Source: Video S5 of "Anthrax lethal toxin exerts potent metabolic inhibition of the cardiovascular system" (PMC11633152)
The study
The authors isolate primary cardiomyocytes (heart muscle cells) from 1 to 3 day old newborn mice, and endothelial cells from mouse lungs, treat them with anthrax lethal toxin (LT, made of protective antigen, PA, plus lethal factor, LF, a protease that cleaves MEK kinases), and test what the toxin does to these cells.

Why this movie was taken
The cardiomyocytes as isolated beat spontaneously in culture, and their contractions were recorded with and without toxin. This is one of three movies (S4 to S6) of cells treated with LT (PA and LF, each 1 µg/mL) for 24 h; Videos S1 to S3 show untreated cells. It is one greyscale view with no fluorescent marker described. The file appears to be a tablet screen recording of a camera app ("ECHO Pro" shows in the last frame), so buttons, dark side borders and the closing control menu are not part of the sample. Many frames are repeats. No scale bar or clock is visible in the two frames checked, and the frame interval is not stated.

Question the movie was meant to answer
After 24 h with the toxin, do the cells contract, and if so how often and with what rhythm?

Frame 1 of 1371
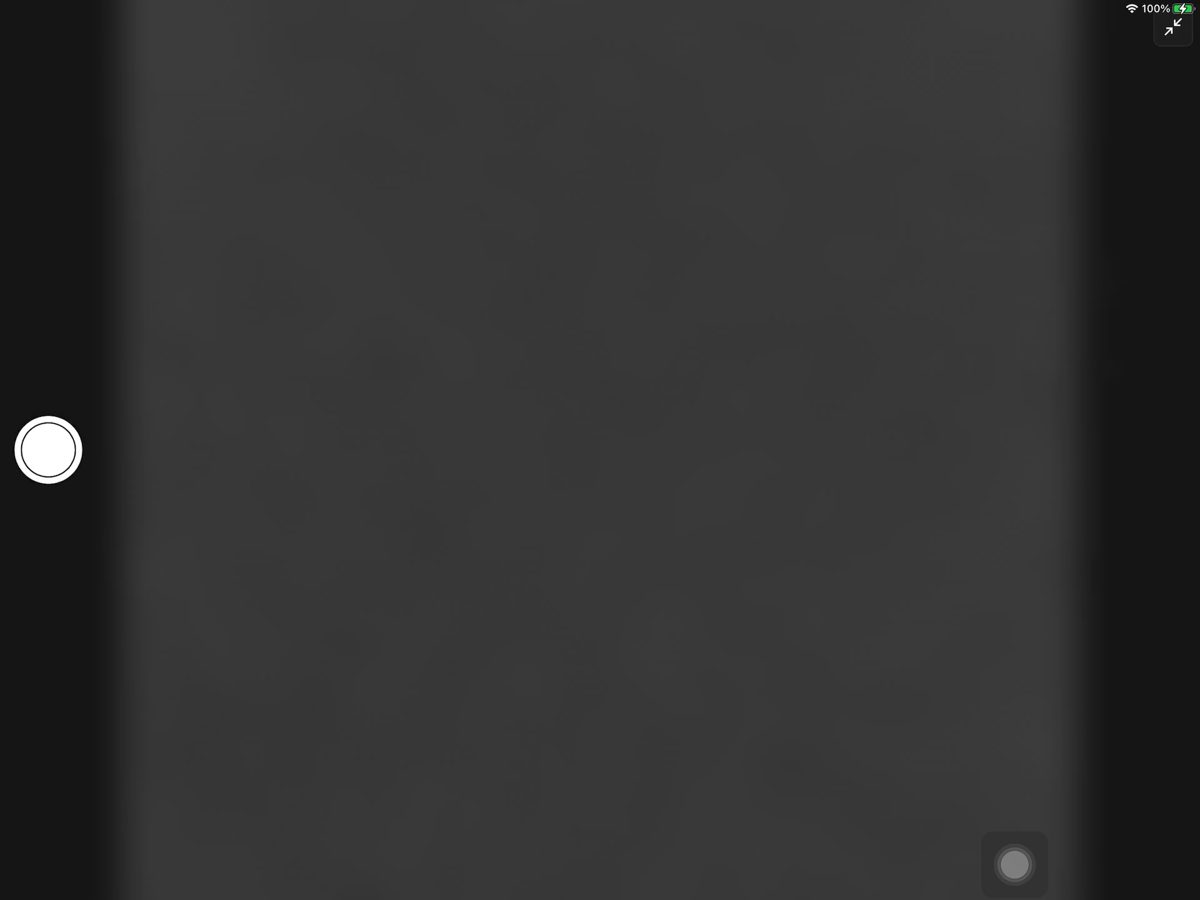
The culture holds heart muscle cells from newborn mice, which have had 24 hours with anthrax lethal toxin. Neonatal cardiomyocytes can beat without a nerve or pacemaker node: their membranes depolarise spontaneously, calcium enters through L-type channels and releases more from the sarcoplasmic reticulum, and the sarcomeres shorten until SERCA and the sodium-calcium exchanger clear the calcium. Where cells touch, gap junctions pass the depolarisation on, so neighbours can beat together.

In other work, PA binds its receptors on the cell surface, is cut by furin-like proteases, assembles into a pore and delivers LF from endosomes into the cytosol, where LF clips the N-termini of most MEKs and so shuts down ERK, p38 and JNK signalling. None of these kinases directly triggers a beat, so any effect on rhythm would probably come through slower changes in calcium handling, ion channels, coupling, contractile proteins or survival. The movie tests whether pacemaking and contraction persist after that day of exposure, and how regularly.

The cells' present state cannot be read: the view is a dim, blurred field, apparently before the live camera image appears, with no resolvable cell borders. It shows neither beating nor arrest, and says nothing about cell loss.

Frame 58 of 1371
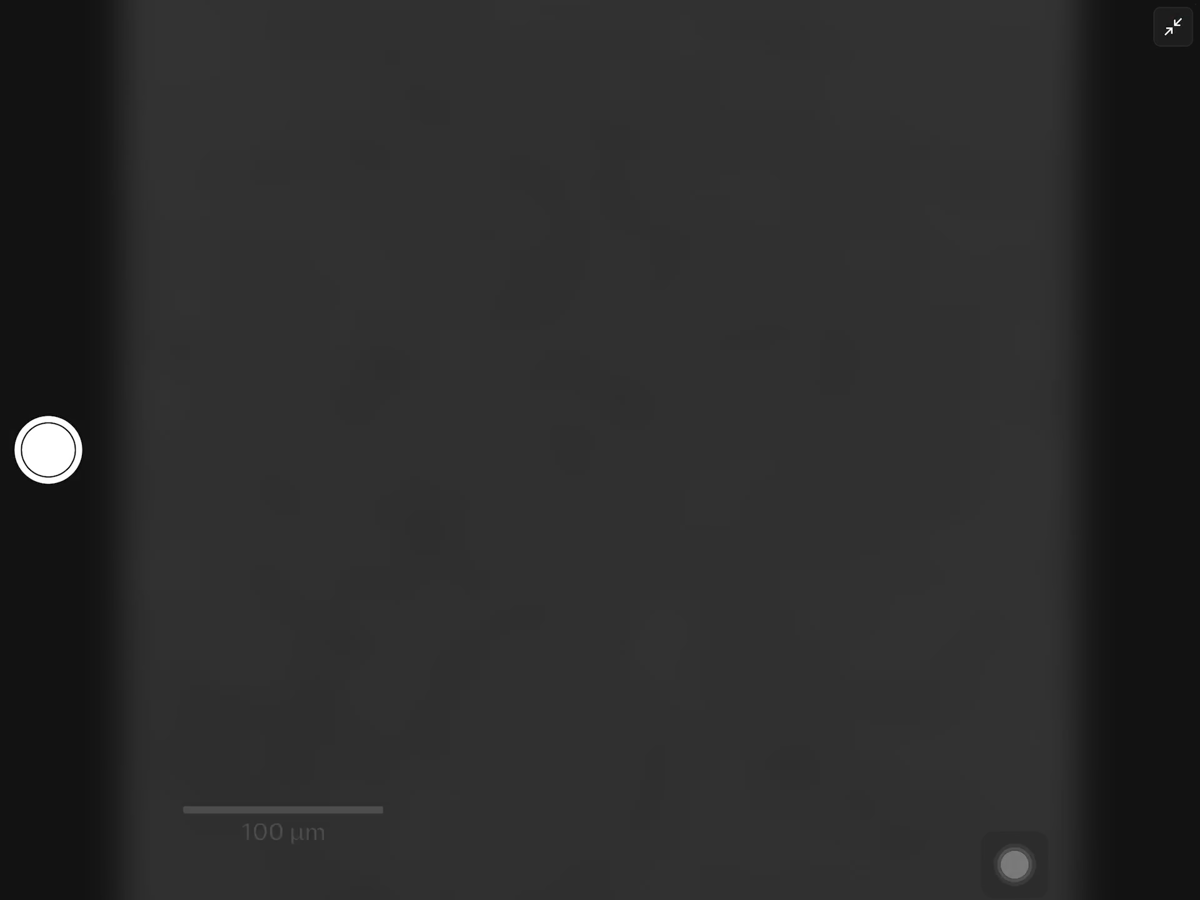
The heart cells' activity still cannot be read: no cell border, nucleus or contracting edge is resolved, so the lack of movement here is not evidence that the toxin has stopped them. The whole view darkens slightly and evenly as the camera display changes, whereas a beat would pull on particular cells and then release them.

A 100 µm scale bar has now faded in. If it applies to the coming image, the field is a little under 0.5 mm across. Spread neonatal cardiomyocytes are typically a few tens of micrometres long in other cultures, so a view this size could hold many cells. That would let us ask not only whether single cells still pace themselves, but also whether neighbours shorten together, as expected if gap-junction coupling survives the toxin, or beat independently.

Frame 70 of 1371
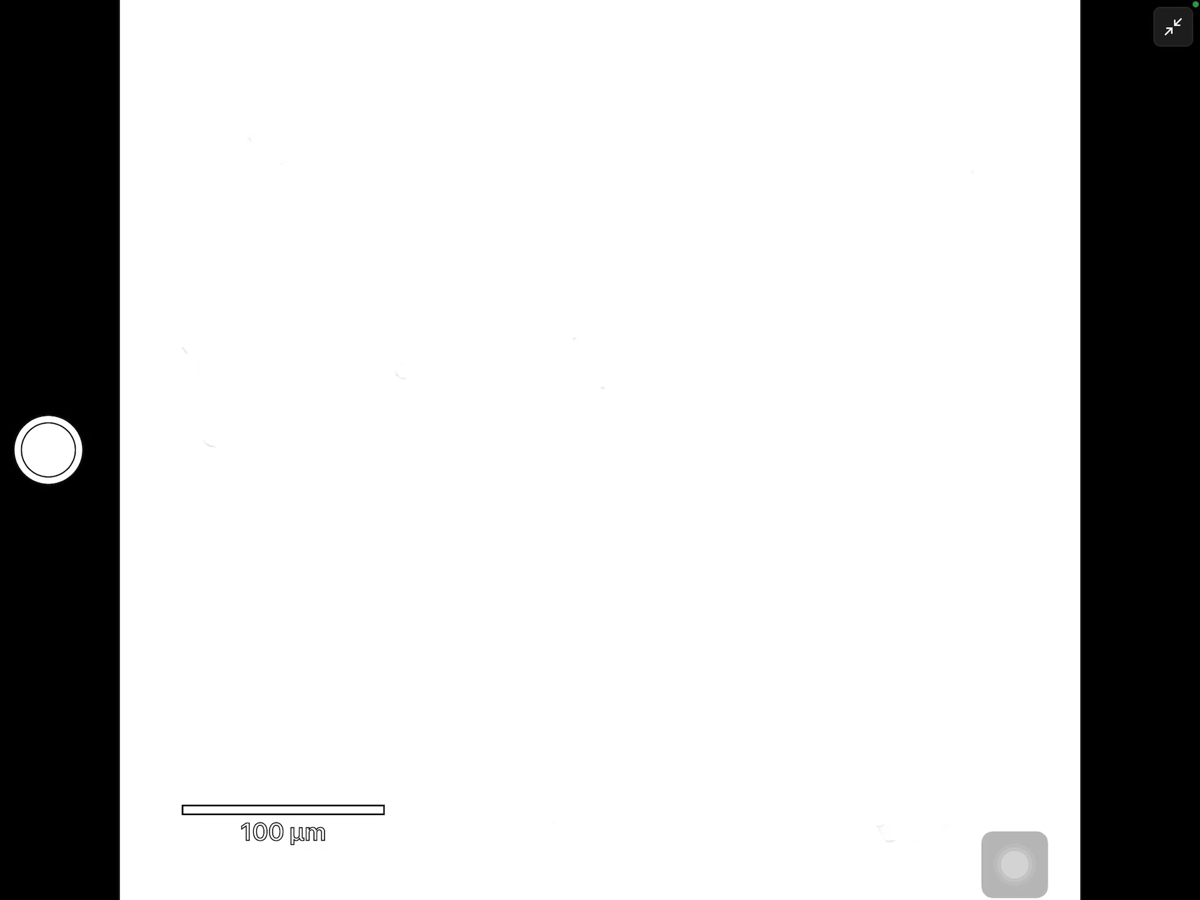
The toxin-treated culture still holds attached, spread cells: for a moment within this interval the live image resolves thin, flat cells with fine streaks running along them, lying as a low layer over much of the field. The streaks are probably actin bundles or myofibrils, whose tension is borne by adhesions to the dish, so a day of LT has not detached everything. Small round bodies and knobbly clumps sit among the flat cells. They could be dying or poorly attached cells, blebs or debris, but primary neonatal heart preparations often contain these without toxin, and some of the flat cells may be fibroblasts, which do not beat.

The view then whites out from overexposure, hiding the cells rather than showing their loss. One brief look cannot reveal shortening and relaxation, so beating remains undecided.

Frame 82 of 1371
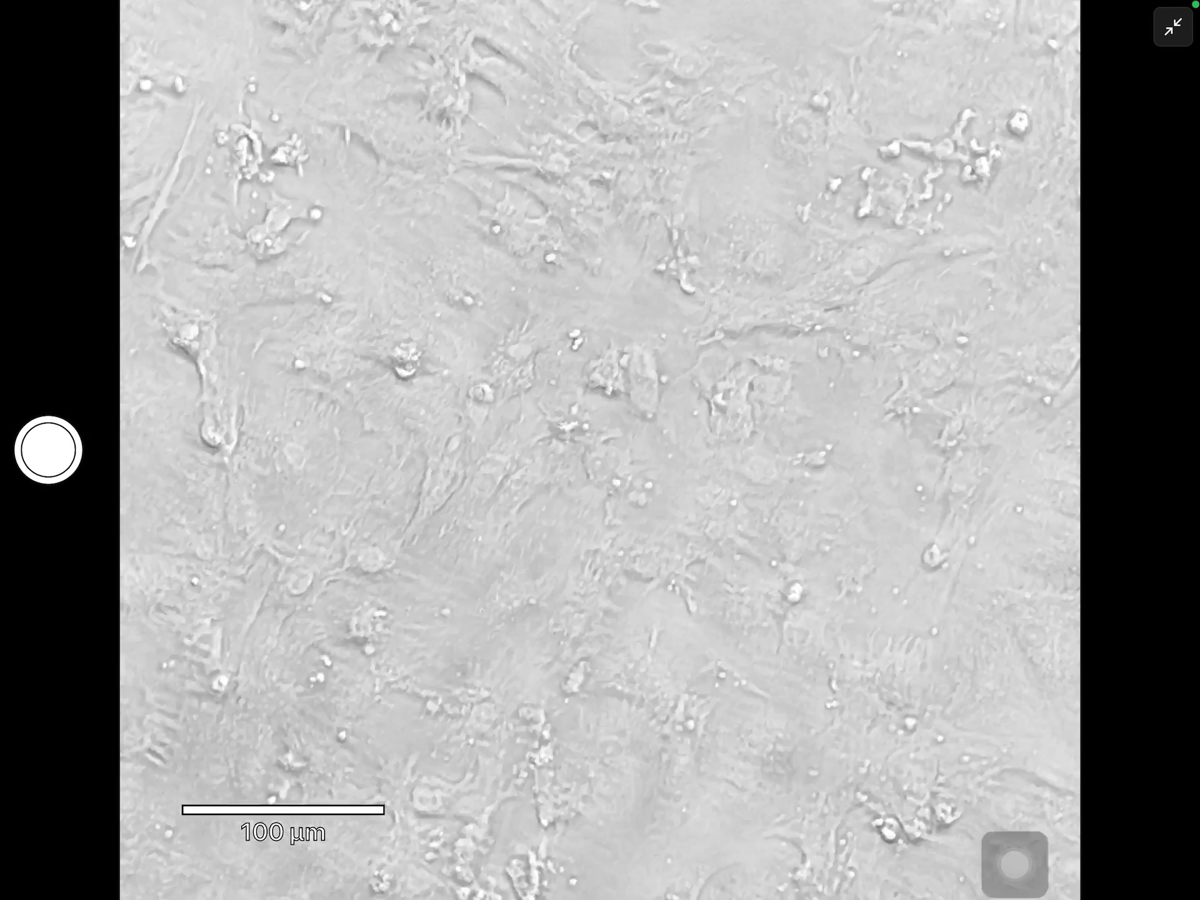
The toxin-treated cells form a nearly continuous, firmly attached sheet, and they hold still over this short stretch. As the exposure settles, cell edges, long spindle-shaped processes and the knobbly clumps keep their positions, with no patch visibly shortening and springing back. The overall darkening is the camera adjusting.

This is not yet evidence of arrest. Between beats, a cardiomyocyte rests while SERCA and the sodium-calcium exchanger keep cytosolic calcium low, and with an unknown frame interval these few frames could fit inside one such pause.

The clearer view supports the earlier reading that many cells remain spread. Pale ovals roughly 15 µm across within the flat layer are probably nuclei, and the parallel streaks suggest cytoskeleton still under tension. The beaded clumps, some tens of micrometres across, may be dying cells or preparation debris, so toxin killing cannot be judged without the untreated movies. Shape alone also cannot separate flat myocytes from fibroblasts; rhythmic shortening would identify the former.

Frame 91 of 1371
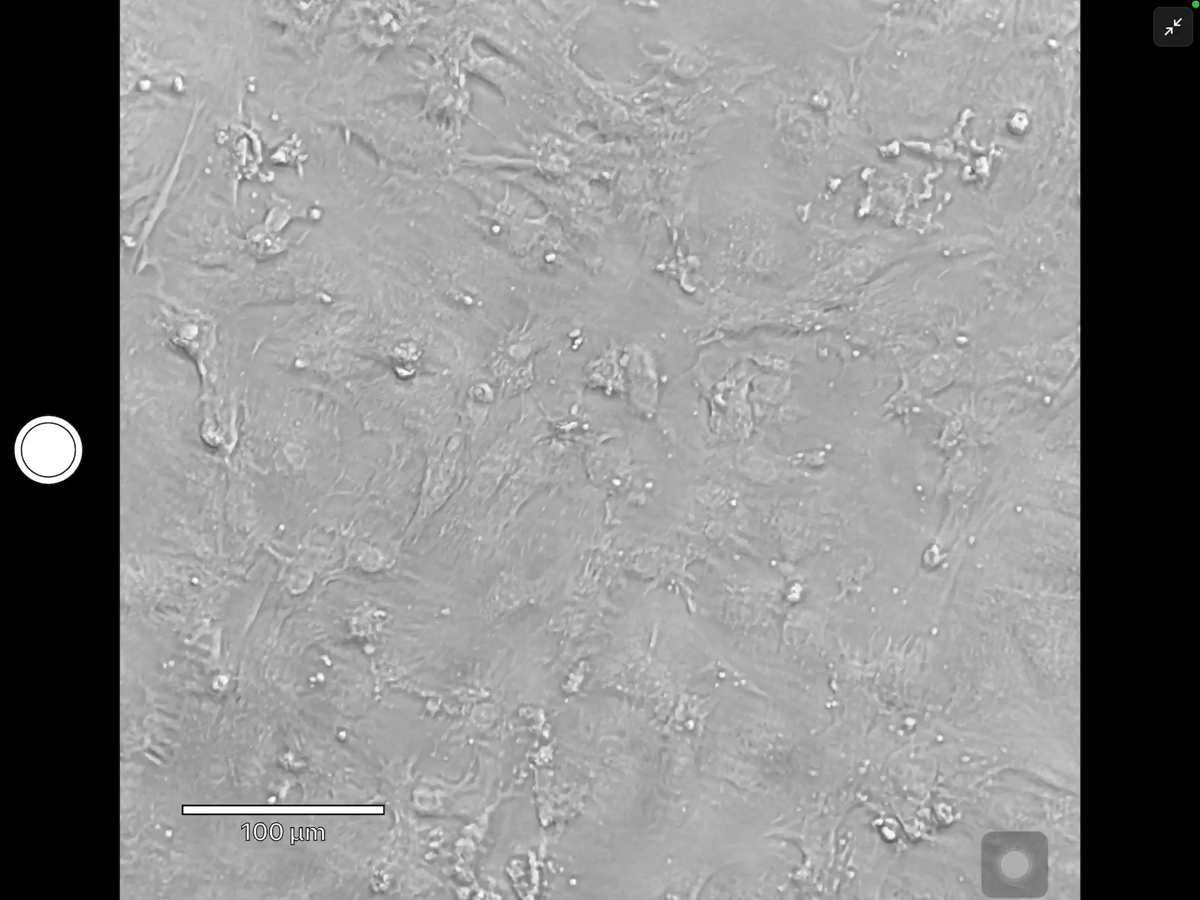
The toxin-treated cells show no resolvable contraction over these nine frames. The spindle-shaped processes, probable nuclei and knobbly clumps keep their positions while the camera goes on darkening the view. The clumps resting on the sheet are useful passive markers, because a myocyte shortening beneath or beside them would tug them along and then let them recoil, and none does. A twitch moving an edge by much less than a micrometre could still be missed.

The stillness fits resting myocytes between beats, myocytes that have stopped pacing or contracting, or a field made up largely of fibroblasts. Spontaneously beating neonatal myocytes in other cultures often rest for several tenths of a second or longer between twitches. If the recording ran at about 30 frames per second, which is a guess, this interval would last only some 0.3 s, too short to separate a pause from arrest.

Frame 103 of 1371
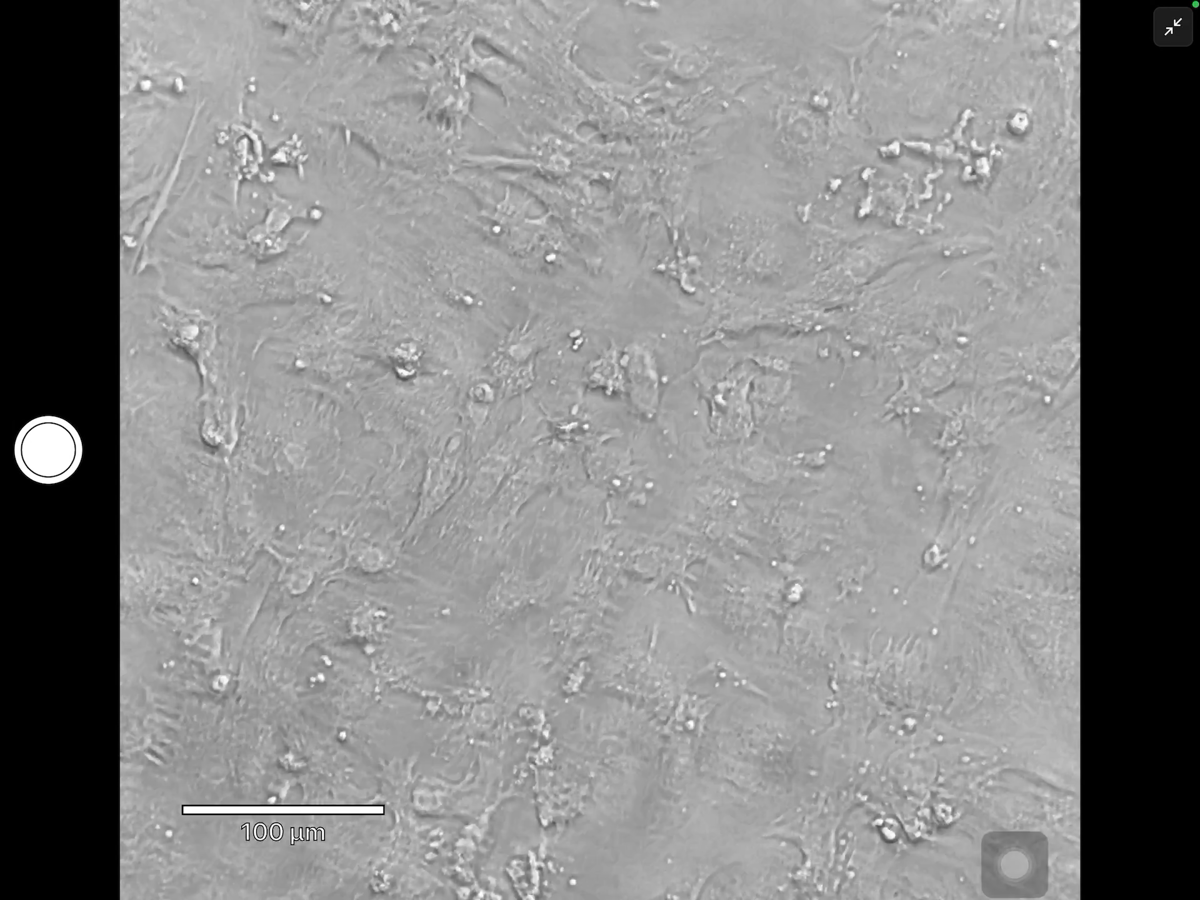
The toxin-treated sheet stays mechanically quiet: spindle-shaped processes, probable nuclei and attached clumps hold their places, and no patch shortens and recoils. The faint changes in texture among the flat cells come without any displacement, so they are more likely the camera and video settling than sarcomeres at work.

With the preceding stretch, the quiet now spans about 21 frames, or roughly 0.7 s if the rate is near 30 per second, which is still a guess. Well-coupled neonatal mouse myocytes in other cultures often beat one to several times a second, so fast beating shared across the sheet becomes less likely. Slow or irregular pacing, weak twitches too small to resolve, and true arrest all remain possible. A longer pause would be needed to tell them apart, and only the untreated movies could tie it to LT.

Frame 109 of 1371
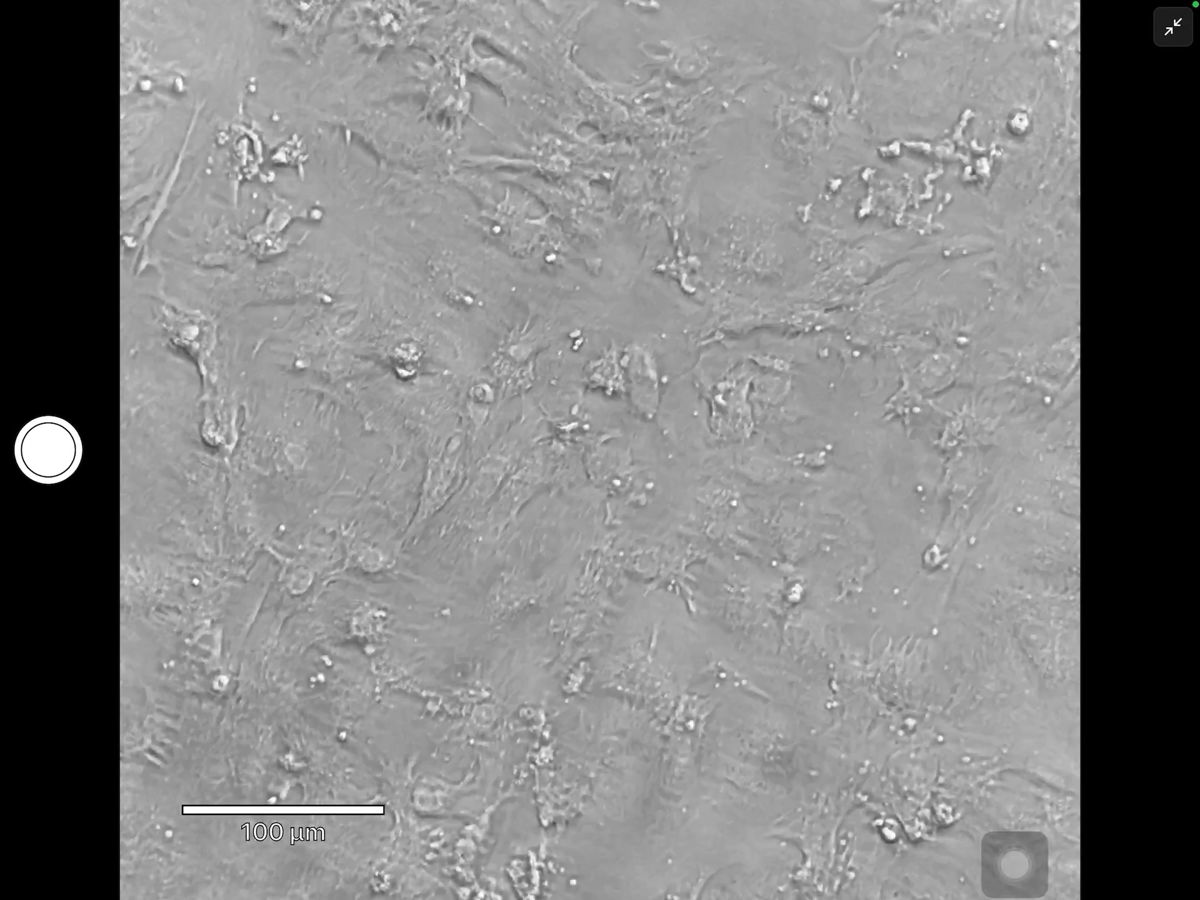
The toxin-treated sheet remains mechanically quiet. Attached clumps, star-shaped cells and thin processes keep their spacing, with no local pull and recoil, and the fine streaks fade slightly without shifting, which is better explained by video smoothing than by myofibrils relaxing.

The quiet stretch now covers about 27 frames, or some 0.9 s at the guessed 30 frames per second. That argues further against fast, sheet-wide beating, but a slow pacemaker could still be between discharges. Any myocytes here may be resting with low cytosolic calcium while their membranes drift toward threshold, or they may not be firing at all; this view cannot show voltage or calcium. The cells' unchanged spread shape suggests that their adhesions are holding, so whatever keeps them still is not accompanied by visible detachment or sustained contracture over this interval.

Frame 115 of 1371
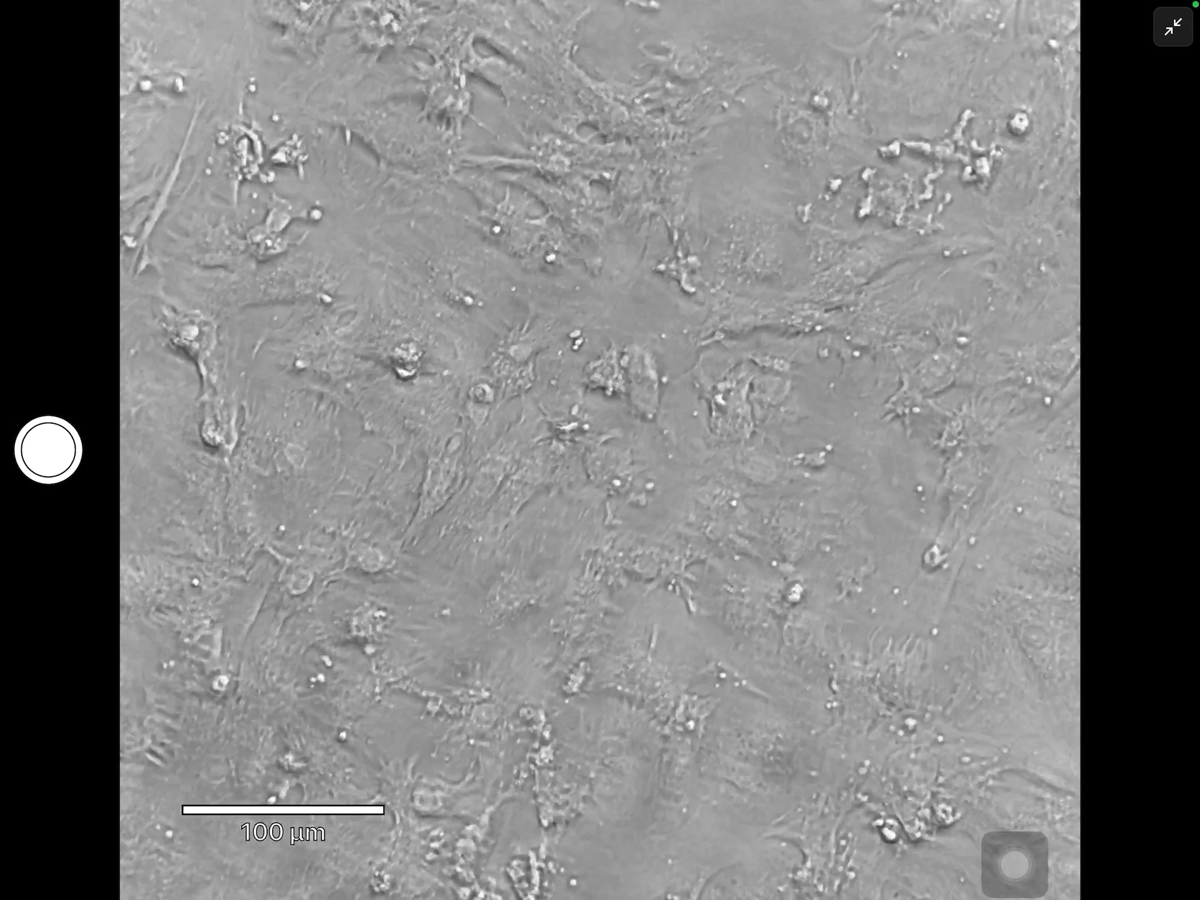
The toxin-treated sheet still shows no visible beat. Across these six frames the stalked cell with its rounded end, the spindle-shaped processes and the knobbly clumps keep the same spacing, and no part of the sheet draws in and lets go. Slight sharpening and softening of the streaks comes without displacement, so it does not indicate sarcomeres shortening.

The quiet now covers about 33 frames, or 1.1 s at the guessed 30 frames per second, though repeated frames make that time uncertain. It slightly weakens the case for pacing above about one beat per second with twitches large enough to move this sheet. Slower pacing remains possible, as does failure further downstream: a myocyte can still fire and release calcium yet barely shorten if its myofibrils are weak. Stillness alone cannot separate those from electrical silence, or show whether LT is the cause.

